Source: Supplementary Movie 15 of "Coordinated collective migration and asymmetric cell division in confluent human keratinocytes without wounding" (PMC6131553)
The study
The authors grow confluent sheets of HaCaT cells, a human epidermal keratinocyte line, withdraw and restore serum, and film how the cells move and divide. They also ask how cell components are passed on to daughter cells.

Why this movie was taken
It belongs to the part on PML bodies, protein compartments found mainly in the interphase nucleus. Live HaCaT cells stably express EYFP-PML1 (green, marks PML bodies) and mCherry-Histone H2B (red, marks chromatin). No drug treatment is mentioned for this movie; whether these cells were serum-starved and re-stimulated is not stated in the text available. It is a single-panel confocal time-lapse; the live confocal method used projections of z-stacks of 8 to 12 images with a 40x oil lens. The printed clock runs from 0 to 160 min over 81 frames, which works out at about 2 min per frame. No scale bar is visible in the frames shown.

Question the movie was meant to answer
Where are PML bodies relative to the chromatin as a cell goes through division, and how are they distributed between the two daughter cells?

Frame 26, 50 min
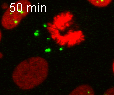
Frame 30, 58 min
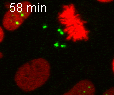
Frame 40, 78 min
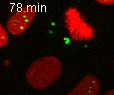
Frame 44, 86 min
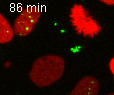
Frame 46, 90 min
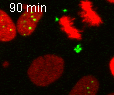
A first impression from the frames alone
One-sided inheritance appears to be set in prometaphase, when the chromosomes move away and leave the PML bodies behind. Frames: at 44 min PML foci lie around much of the chromosome ring. By 50 min all visible foci are on one side. Over those 6 min the foci shift about as far as the neighbouring nucleus, while the chromosome ring moves clearly farther. The side then stays the same through plate formation and metaphase, and that side's daughter receives essentially all visible aggregates at 90-96 min. Inference: the asymmetry may come from early spindle or chromosome displacement, plus a spindle that did not turn afterwards, rather than from late sorting of PML to one pole. The background says nothing about when or how the asymmetry arises. Caveats: one division, and two foci on the opposite flank could have left the imaged depth instead of crossing.

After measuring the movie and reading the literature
Chromosomes shift and leave PML bodies behind
In the one dividing cell filmed, the chromosomes moved away from one side just after the nucleus opened, most PML bodies stayed there, and one daughter got nearly all of them; the source paper already reports this sequence.

What could not be tested comes first. This movie has one division, no cell outline, no spindle poles and no perturbation, so the cause is inferred.

PML bodies are released into the cytoplasm when the nuclear envelope breaks down. The first reader proposed that the inheriting daughter is fixed within minutes, because the chromosomes move off and leave the bodies behind.

In this one cell the timing holds. Between 42 and 54 min the chromosomes travel 24 pixels along the later spindle axis, while two neighbouring nuclei travel 1 and 12 pixels. The share of PML signal on the lower-left side rises from 0.48 at 42 min to 1.00 at 50 min and stays there to 88 min. After separation the other daughter's side holds only specks, about 1% of the signal or less, even at half the detection threshold.

Is chromosome movement enough? If foci are held still and only the chromosomes move, 9 of 9 foci seen at 42 min end on the inheriting side. Other starting frames and drift references give at least 7 of 8. So it is sufficient for most foci.

Several measurements speak against a purely passive account. The foci draw together (axial spread 8.5 to 5.1 pixels), their centre later moves 8 pixels, and one focus rides with the chromosomes before coming back about 14 pixels in two minutes. Mitotic PML is reported on early endosomes and some spindle poles, so active transport may contribute. The signal is flat during the sorting, but it falls around envelope breakdown and dips again in metaphase, so some foci may have faded or left focus. The plate axis also tilts late in metaphase.

No other movie described shows PML dividing. In Movies 12 and 13, chromatin of 3 of 3 cells inspected starts near a cell edge and then moves inward (by eye). In Movie 12 it retreats about 37 pixels relative to a neighbour, after a delay.

The source paper already states the sequence: release towards P1, chromatin reversal towards the cell centre, deposition on P1. Figure 5e is this cell. Figure 5f gives 14 of 14 divisions, chosen for complete asymmetry. Supplementary Figure 8 shows another cell with its outline. The background given to the first reader left this out.

The finding is sound for this cell and not new. What remains is a displacement measurement, a passive calculation and a weak hint of active gathering in one cell.

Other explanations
1) Active transport of PML towards P1 (endosomes, microtubules or pole). For: contraction of the foci, one flank focus crossing, later clustering; mitotic PML is reported on early endosomes and partly on spindle poles. Against: PML centroid nearly still in frames 22-26 while chromosomes move 20 px, and the passive test covers 7-9 of 8-9 foci. About 15-20% as main cause, about 40% as a contributor.
2) Far-side foci left the imaged depth. For: drop at frames 20-22 and the metaphase dip. Against: signal flat in frames 22-30 while the share rises from 0.48 to 1.00. About 5%.
3) Late sorting at anaphase: excluded for visible foci in this cell.
4) Field drift: not the sole cause; neighbours +1 and +12 px against +24 px.

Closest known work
PMC6131553 (source; opened): same cell, sequence and explanation. Left as new: only the displacement numbers and passive test for one cell. PMC6721746, 'PML Bodies in Mitosis' (opened by keyword): repeats the asymmetric segregation to the front daughter and reports mitotic PML on early endosomes and some spindle poles; the passages read do not give displacement kinetics. PMC1750924 (not opened; abstract): asymmetric inheritance of aggregated damaged protein, different cargo.

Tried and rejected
Field drift (two neighbours); depth loss during sorting (signal flat in frames 22-30, although it changes before and later); late sorting; hidden P2 foci (half-threshold scan: about 1% or less); active sorting as a necessity (passive test suffices for most foci, but contraction speaks against purely passive). Fig. 5e panel times look inconsistent with the movie clock when matched by eye; not pursued, and the order of events is unaffected.

